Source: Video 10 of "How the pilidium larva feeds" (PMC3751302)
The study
The authors use high-speed video of live, lab-reared pilidium larvae of the nemertean worm Micrura alaskensis to study how they feed on small flagellate algae, here the cryptomonad Rhodomonas.

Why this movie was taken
It belongs to the description of the buccal ridges, a pair of densely ciliated ridges along the posterior wall of the buccal funnel, which leads from the vestibule (the space between the two lappets) to the stomach entrance. An exhalant gutter leaves the funnel beneath the stomach. The larva is untreated and trapped between slide and coverslip, so its lappets cannot flap well. Single panel, greyscale transmitted light (apparently DIC), no fluorescent marker. The matching still figure labels buccal ridge, stomach, exhalant gutter and a Rhodomonas cell; the movie frames carry no structure labels. Recorded at 500 frames per second (2 ms per recorded frame), played at 30 fps, about 16x slow motion; no clock printed. Scale bar 50 µm.

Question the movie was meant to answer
What do the cilia of the buccal ridges, the funnel walls and the algal cell do over the course of the recording?

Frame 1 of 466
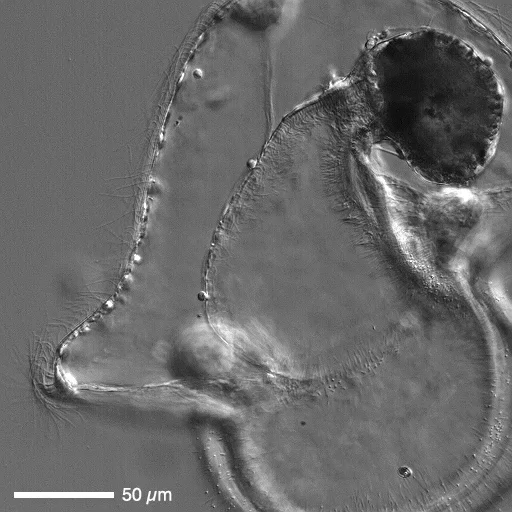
The buccal funnel of this pilidium is open and relaxed, leading up from the vestibule between the lappets to the stomach entrance. Two epithelia bound it: a thin anterior wall with a sparser fringe of cilia, and a posterior wall whose thick, densely ciliated edge is the buccal ridge. The stomach beyond is rounded and optically dense, probably from its thick cells and earlier meals. Outside, long cilia clothe the swimming epithelium. A thin strand crosses the clear blastocoel to the anterior funnel wall, probably muscle that could move it.

In a feeding larva, ciliary currents carry water and algae into the funnel. The water must leave again, through the exhalant gutter beneath the stomach, while algae are kept and passed inward. The ridges stand where those paths divide, so the movie asks how their cilia and the funnel walls handle a Rhodomonas cell, over about 0.93 s.

Ridge cilia project into the lumen at differing angles, and regular banding near the stomach entrance suggests neighbouring cilia are at staggered beat phases, though one still cannot prove beating. No alga is evident in the funnel. A refractile body about 7 µm across, well below it in the lappet region, could be a Rhodomonas, but its identity and depth are uncertain.

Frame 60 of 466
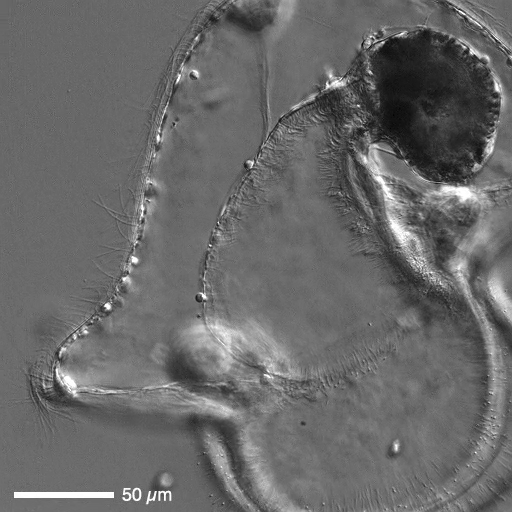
The ridge cilia idle in a slow metachronal wave while the funnel stays relaxed. Tufts run down the posterior ridge, away from the stomach, at roughly 0.2 mm/s and pass any point about every 80 ms, so each cilium beats near 12 Hz. That matches the slow 'at rest' ridge beat recorded elsewhere in this study. Travelling tufts show that the earlier banding does reflect staggered phases. The long cilia of the lappet's inner margin lie low, showing only short tips.

The refractile body in the lappet region advances about 13 µm toward the funnel, turning from a round to an elongated profile, as a tumbling, ovoid Rhodomonas would. For most of the interval it creeps at 60-100 µm/s, within reach of both weak inflow and a cryptomonad's own swimming.

In the last 10 ms or so the larva begins to respond. The posterior lappet wall starts to draw in, the ridge wall starts to move back, and the cell quickens to about 300 µm/s. It is then some 70 µm from the ridge and touches nothing visible, so what triggers the change is unknown. A second, blurred body outside the lappets may be another alga.

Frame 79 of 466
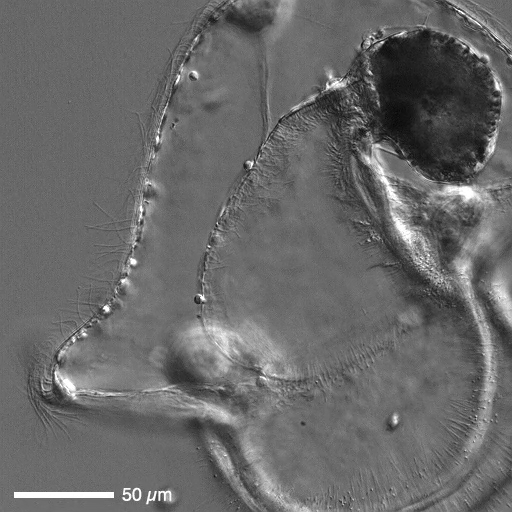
The larva switches on a coordinated capture response: the lappet draws in, its inner ciliated band stands up, and the ridge beat accelerates. The posterior lappet wall moves inward by about 3-4 µm in 38 ms while the stomach holds still, so lappet muscle probably shortens. Along the lappet's inner margin, cilia that lay low swing up within about 20 ms into straight bristles nearly 20 µm long, pointing into the vestibule. Other recordings in this study show the same band erecting during feeding, apparently as a fence against escape.

On the posterior ridge, a wave starting near the stomach runs down at about 0.5 mm/s, more than twice the resting speed, so the cilia are changing to a faster beat. The ridge wall also shifts back about 2 µm, beginning to widen the funnel.

The alga-like cell covers another 13 µm at about 350 µm/s. That is fast for a cryptomonad swimming alone, so water moved by cilia and by the shifting walls probably does most of the carrying. The cell is still far from the ridges, so contact with them cannot have set off the response.

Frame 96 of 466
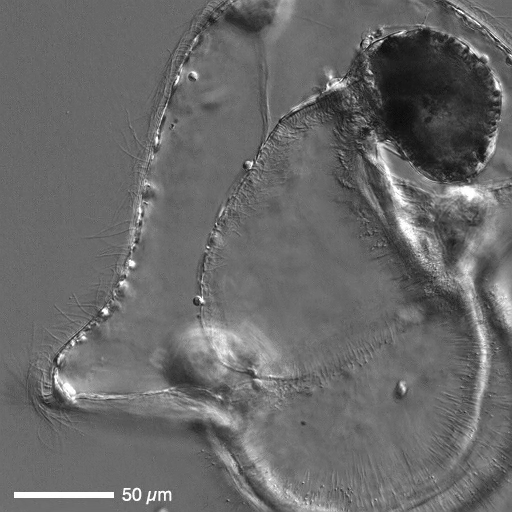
The capture response builds. The ridge cilia now send a wave down the posterior ridge about every 30 ms, against about 80 ms at rest, so their beat has more than doubled. The tufts look irregular while the new rhythm settles, with no stop or reversal. The inner lappet band keeps erecting, and more of the rim now carries standing cilia aimed into the vestibule.

The lower posterior lappet rim draws in another 4-5 µm or so over 34 ms while the stomach stays put, and the anterior lobe's tip sinks about 2 µm, so muscle shortening is a better explanation than drift. The posterior ridge wall moves back by about 3 µm, so the funnel is widening as the space below it is drawn in.

The alga-like cell travels about 16 µm, averaging near 480 µm/s. Its speed rises gradually, without the burst of an escape leap, so it is probably riding an inflow. Faster cilia, the closing lappet and the widening funnel could all feed that flow, and the frames cannot separate them. The cell is still nearly 50 µm from the ridge, so ridge cilia are not touching it.

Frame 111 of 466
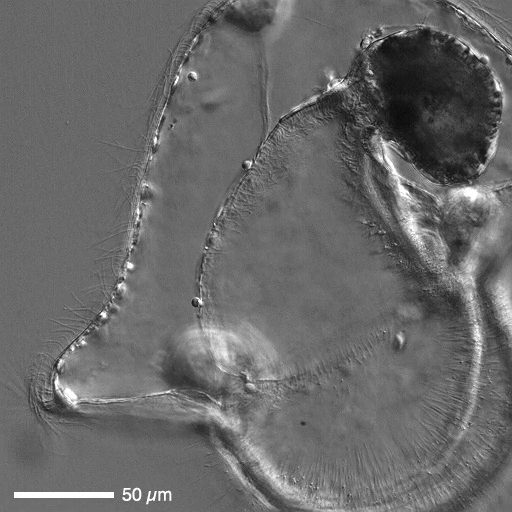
The larva is now enlarging its funnel while it closes the vestibule below, and the alga-like cell is swept toward the funnel opening. The posterior ridge wall moves back about 4 µm in 30 ms, the posterior lappet wall moves in about as far, and the bottom of the lappet rises by some 6 µm. Water pushed out of a shrinking vestibule into a widening funnel would add to the flow from the faster ridge cilia. This is an inference, because nothing else in the water traces the current.

The cell travels about 24 µm, from roughly 0.6 mm/s to just over 1 mm/s. That is several times typical cryptomonad swimming and builds steadily along a nearly straight path, so entrainment is more likely than an escape leap.

The inner lappet band now stands as a nearly continuous palisade around the visible rim, behind the cell as it leaves. The posterior ridge cilia keep sending rapid waves of tufts away from the stomach. The cell is still roughly 25 µm short of them, so the larva's response does not depend on ridge contact.

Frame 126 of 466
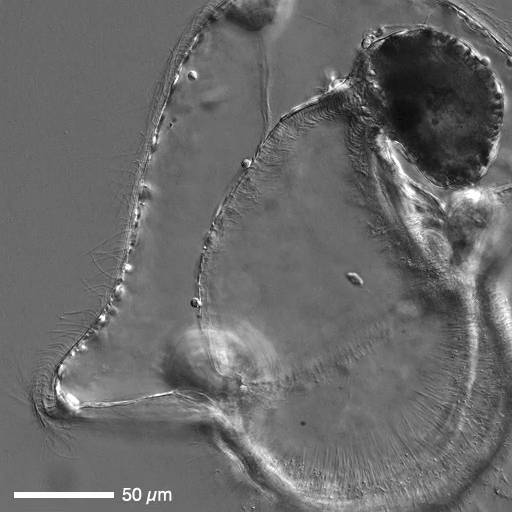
The alga-like cell is carried past the lower end of the posterior ridge and into the widening funnel, without visibly touching the ridge cilia. It travels about 38 µm in 30 ms, peaks near 1.5 mm/s at the funnel opening, then slows to under 0.9 mm/s as its path bends forward, away from the ridge. A current that is fastest at the opening and spreads out inside would explain this. The peak also falls while the walls are moving fastest, so the flow itself may be a brief pulse. The cell sharpens into a spindle lying along its path, with a fine trailing thread that is probably a flagellum, strengthening the case for Rhodomonas.

The posterior ridge wall swings back another 4 µm, the upper anterior wall moves slightly forward, and the bottom of the lappet rises about 6 µm. Muscles of the lappet and perhaps of the funnel are therefore probably opening the funnel and closing the vestibule together. The inner lappet band stays erect between the cell and the outside. Ridge waves keep passing about every 28-30 ms and become more regular.

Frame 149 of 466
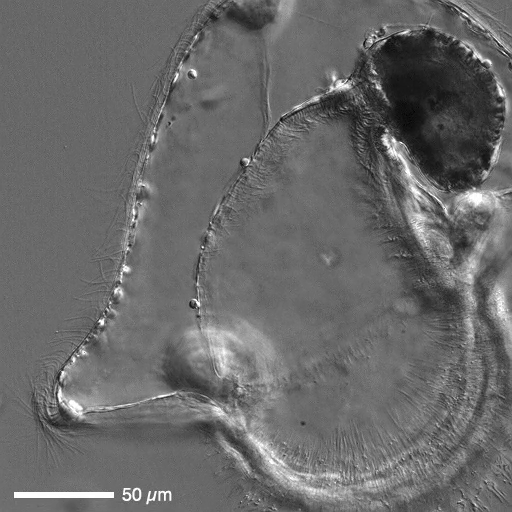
The alga-like cell loses most of its speed in the wide middle of the funnel instead of being swept onto the ridge. It travels about 17 µm in 46 ms, slowing from about 0.6 mm/s to roughly 0.25 mm/s, and ends about 30 µm from the nearest ridge cilia. A cell this small cannot coast, so the water around it must have slowed, either because the inflow spreads out here or because the pulse driven by the walls is fading. Its sharp spindle also blurs, so it has left the focal plane or turned end-on, and motion in depth could hide some of its speed.

Wall movement is indeed slowing. The posterior ridge swings back only about 3 µm more and is nearly at its limit, and the bottom of the lappet rises about another 5 µm. The funnel is now clearly wider between ridge and anterior wall than when the response began.

The ridge cilia have settled into a regular fast beat near 37 Hz, with evenly spaced tufts still travelling away from the stomach. They do not touch the cell. The erect inner lappet band lies behind it, but its retention is not yet shown.

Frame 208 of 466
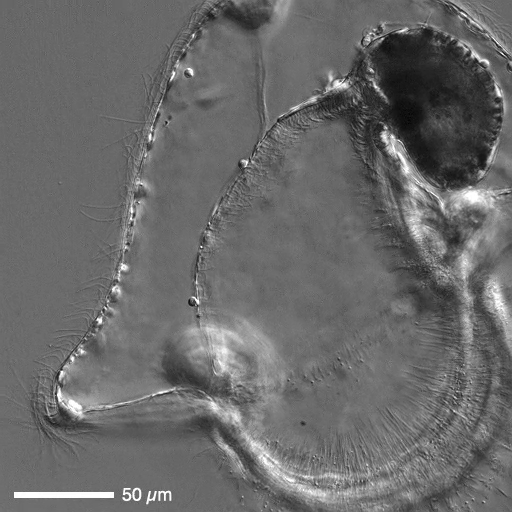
The capture posture reaches its peak and begins to ease, while the alga-like cell hovers in mid-funnel and then turns toward the posterior ridge. The ridge wall stops moving back after about 30 ms, leaving the funnel over 20 µm wider than at rest at mid-ridge level. The lappet reaches its most drawn-in position at about 350 ms and then starts to move out. Relaxing lappet muscle would explain this. The anterior funnel wall, stretched about 5 µm during the closure, also begins to shorten, perhaps only by elastic recoil.

For about 60 ms the cell creeps toward the stomach entrance at roughly 130 µm/s, then veers posteriorly and quickens, ending about 12-15 µm from the nearest ridge cilia. Flow drawn toward the ridges could carry it, but its own steering is equally possible. It fades to a faint smudge as it leaves the focal plane.

The ridge cilia beat steadily near 37 Hz, each wave running away from the stomach at about 0.5 mm/s. The inner lappet band stays erect. Outside, a second blurred particle sweeps past the anterior lobe's tip at nearly 1 mm/s, showing that water near the larva can carry particles that fast.

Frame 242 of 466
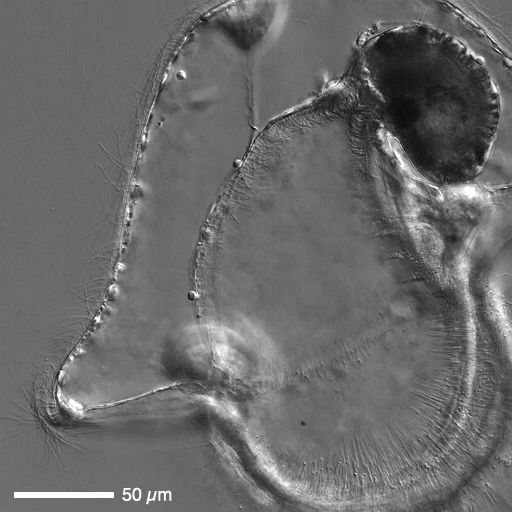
The larva now starts pulling its apical organ inward, probably by contracting the strand that ties it to the anterior funnel wall. Little happens for about 15-20 ms. The dark apical body then descends about 8 µm by the end of the 68 ms interval, while the strand shortens by about 5 µm and straightens. Active shortening fits better than slack, and pilidia of this species do have a retractor muscle of the apical organ (PMC3014920).

The anterior funnel wall also loses about 3 µm along its middle, returning to its resting length. The lappet continues to move out, by roughly 5 µm along its lower rim, so recoil may explain the wall's change. The funnel stays open and the inner lappet band stays erect.

The blurred alga-like cell reaches the tips of the posterior ridge tufts within about 30 ms and hovers there for some 30 ms more, still out of focus, before it fades near the end of the interval. It does not pass behind the ridge in this view. Contact cannot be judged, because its depth is unknown. The ridge cilia keep beating regularly, at about 37-39 Hz.

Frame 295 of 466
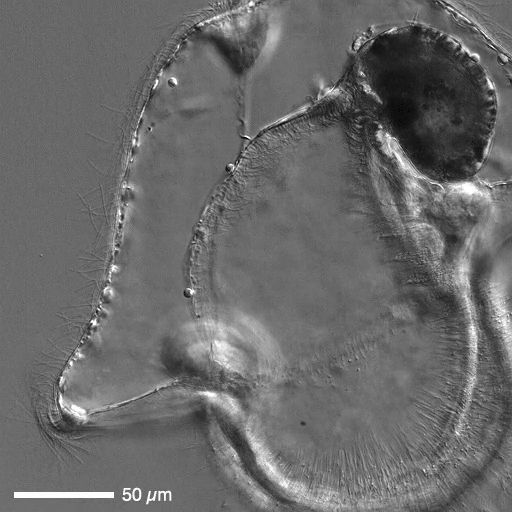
The apical retractor keeps contracting and the anterior funnel wall now shortens below its resting length, while the alga-like cell probably waits at the ridge cilia. The apical organ descends by about another 13 µm over 106 ms, and the strand shortens from roughly 40 to 33 µm, its surface wrinkling as a contracting fibre's would. Its attachment on the funnel is not pulled toward the apical organ but moves forward. Below it the wall loses 4-5 µm, while the stretch running up to the stomach straightens. Muscle in the anterior wall therefore probably contracts too, though no fibres are resolved.

The anterior outer epithelium bulges about 3 µm beyond whole-larva drift, as expected if the descending apical organ displaces blastocoel fluid. The funnel is not squeezed.

A faint, blurred body reappears at the ridge-cilia tips about 50 ms into the interval, where the alga-like cell was last seen, so it is probably the same cell. It hovers, then in the last 20-30 ms shifts about 4 µm toward the stomach. The ridge waves run past it the other way, at about 39 Hz and 0.5 mm/s, without arrest.

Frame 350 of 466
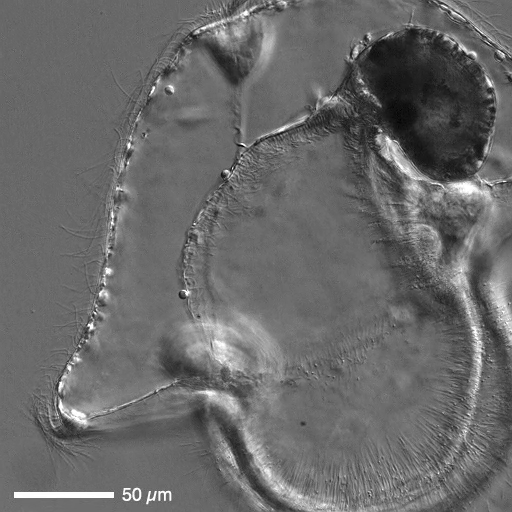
The ridges now appear to convey the captured cell toward the stomach. The faint, out-of-focus body, probably the same alga, moves about 15 µm along the tips of the posterior ridge cilia toward the stomach entrance in 110 ms, about 130 µm/s. The tufts travel the opposite way, away from the stomach, at about 0.5 mm/s and near 37 Hz. The cell is therefore not pushed along by the visible wave. Water driven by the ridge cilia probably carries it, though slow swimming is not excluded.

The apical retractor is slowing. The apical organ descends about 6 µm, half its earlier rate, but the strand shortens by only 2-3 µm because its lower attachment moves down and forward with it. Below that attachment the wall loses about another 2-3 µm, so contraction in the anterior wall probably pulls strand and apical organ down together.

The stomach barely moves, so this is not whole-larva drift. The apical epithelium sinks while the anterior flank bulges about 3 µm, consistent with displaced blastocoel fluid. The posterior lappet wall moves out roughly 3 µm, probably by relaxation or internal pressure, and its inner band stays erect. The funnel stays open and does not clamp around the cell.

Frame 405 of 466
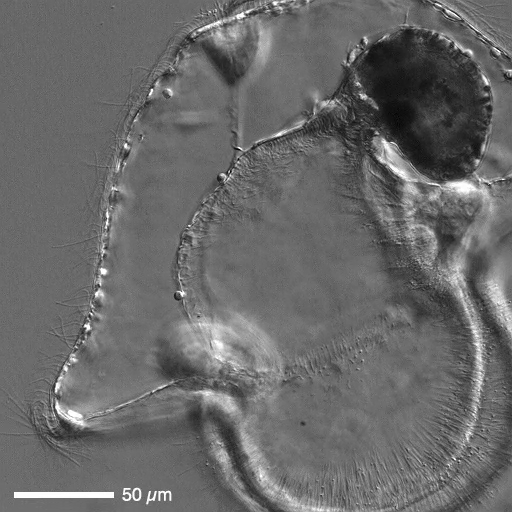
The alga-like cell is carried most of the remaining way to the stomach entrance. It moves about 22 µm further in 110 ms, near 200 µm/s, along the upper posterior ridge and into the corner where the ridge meets the ciliated anterior wall. It grows brighter late in the interval as it comes back toward focus. The track from the ridge tips to this corner is continuous, so the cell has stayed on the feeding side of the ridge and has not left by the exhalant gutter. Another recording in this study shows a Rhodomonas taking the same route.

The ridge cilia keep beating near 37 Hz with waves still running away from the stomach, opposite to the cell's movement.

The apical retractor and anterior wall reach a near-plateau. The larva drifts about 2 µm forward, and beyond this the apical organ descends only about 1 µm. The strand no longer shortens and may lengthen by about 1 µm, because its lower attachment sinks about 2 µm. The wall below loses about 1 µm. There is no clear recoil, so muscle relaxation has not begun. The lappet's inner band is still erect, and the funnel stays wide.

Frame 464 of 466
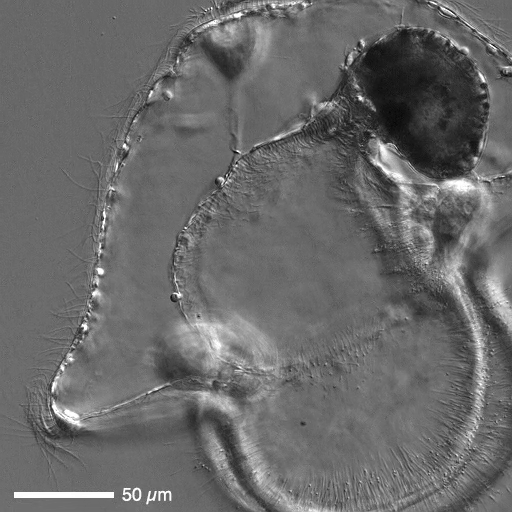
The alga-like cell reaches the cilia just below the stomach entrance and stops there. In the first 40 ms it moves its last 8 µm or so, at about 200 µm/s, sharpening into a bright, elongated body roughly 5 µm long as it enters focus. It then enters the dense cilia where the anterior wall meets the stomach entrance and advances only 2-3 µm more in 80 ms, reduced to a small bright bead with a faint tail. The cilia may be holding it there, but it does not enter the stomach. Esophagus and stomach are separated by a muscular sphincter (PMC3670813), which may still be shut.

The ridge cilia keep beating at about 35-37 Hz, their waves running away from the stomach. The inner lappet band remains erect, though somewhat less prominent.

The apical retractor begins to relax. The apical organ rises about 2 µm, mostly late, and the strand lengthens from roughly 32 to 35 µm and stays straight, while the stomach drifts only about 1 µm. Recoil of the stretched apical epithelium and blastocoel pressure probably drive this. The anterior wall keeps its shortened length, losing no more than 1 µm, so the two probably relax at different times. The funnel stays wide.

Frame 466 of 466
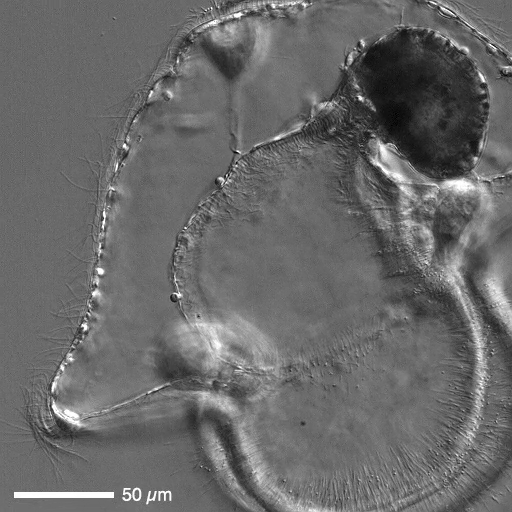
Only cilia move detectably in these last 4 ms, and the alga-like cell stays lodged among those just below the stomach entrance as a small bright bead. The ridge tufts change their bend and reach from one 2 ms step to the next. At the beat rate near 36 Hz that preceded this, 4 ms covers about a seventh of a cycle, so most tufts remain recognisable.

The apical organ, its strand, the anterior funnel wall and the stomach keep their positions. That does not mean the retractor has stopped relaxing: at its recent rate, the recoil would be only about 0.1 µm here. The recording therefore ends with the capture response still partly on. The ridges beat fast, the inner lappet band stands, and the anterior wall remains shortened. The cell has been brought to the stomach entrance but has not been seen to be swallowed, so it could still be taken in or escape.

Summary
The pilidium captures an alga-like cell, probably Rhodomonas, and conveys it to its stomach entrance. At rest (0-110 ms) the ridge cilia beat slowly, near 12 Hz. At about 110-120 ms a coordinated response starts: the lappet draws in, its inner ciliated band stands up, the ridge wall swings back and the ridge beat speeds up, settling near 37 Hz by about 300 ms. The funnel widens from about 64 to 87 µm at mid-ridge by 330 ms. The cell is swept in, peaking near 1.5 mm/s at the opening (about 240 ms), then slows to about 0.25 mm/s in mid-funnel.

The cell hovers at the ridge-cilia tips from about 440 ms. From about 570 ms it moves some 50 µm along them at 130-200 µm/s, reaching the cilia below the stomach entrance by about 850 ms and staying there. It is faint and lost for about 50 ms near 500 ms, so its identity is probable, not certain. Meanwhile the lappet relaxes from about 350 ms, and the apical strand shortens from roughly 50 to 31 µm (430-700 ms), then begins to lengthen.

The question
The movie largely answers this. The ridge cilia roughly triple their beat frequency and never arrest; their metachronal waves run away from the stomach throughout, at about 0.2 mm/s and then 0.5 mm/s (frames 1-60, 60-149, 149-466). The posterior ridge wall moves back about 17 µm and partly returns (frames 55-165, 208-466). The anterior wall is first stretched, then shortens from about 75 to 61 µm between two of its cells (frames 166-466). Neither wall closes around the cell. The cell enters, slows, reaches the ridge tips and is carried up to the stomach entrance (frames 96-242, 266-430). It is not seen leaving by the exhalant gutter, nor being swallowed.

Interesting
1. Lappet, inner band, ridge wall and ridge cilia change nearly together, while the cell is about 70 µm from the ridge. One signal from the lappet margin may trigger them all. Confidence is high for the timing, low for the trigger. Repeated trials with algae, beads and no particles, with calcium imaging, would test this.

2. The cell travels toward the stomach while the ridge waves travel away from it. The waves may run opposite to the effective stroke, so that current along the ridge, not the wave itself, carries food. Confidence is high for the directions, low for the mechanism. Following single cilia and passive beads in three dimensions would separate stroke, flow and swimming.

3. The anterior wall starts shortening about 80 ms before the apical strand, perhaps first by recoil, and stays short as the strand lengthens. Two separately controlled muscles could help hold the funnel open during transport. Confidence is moderate for muscle and low for function. Phalloidin staining, and comparing captures with spontaneous contractions, would test this.

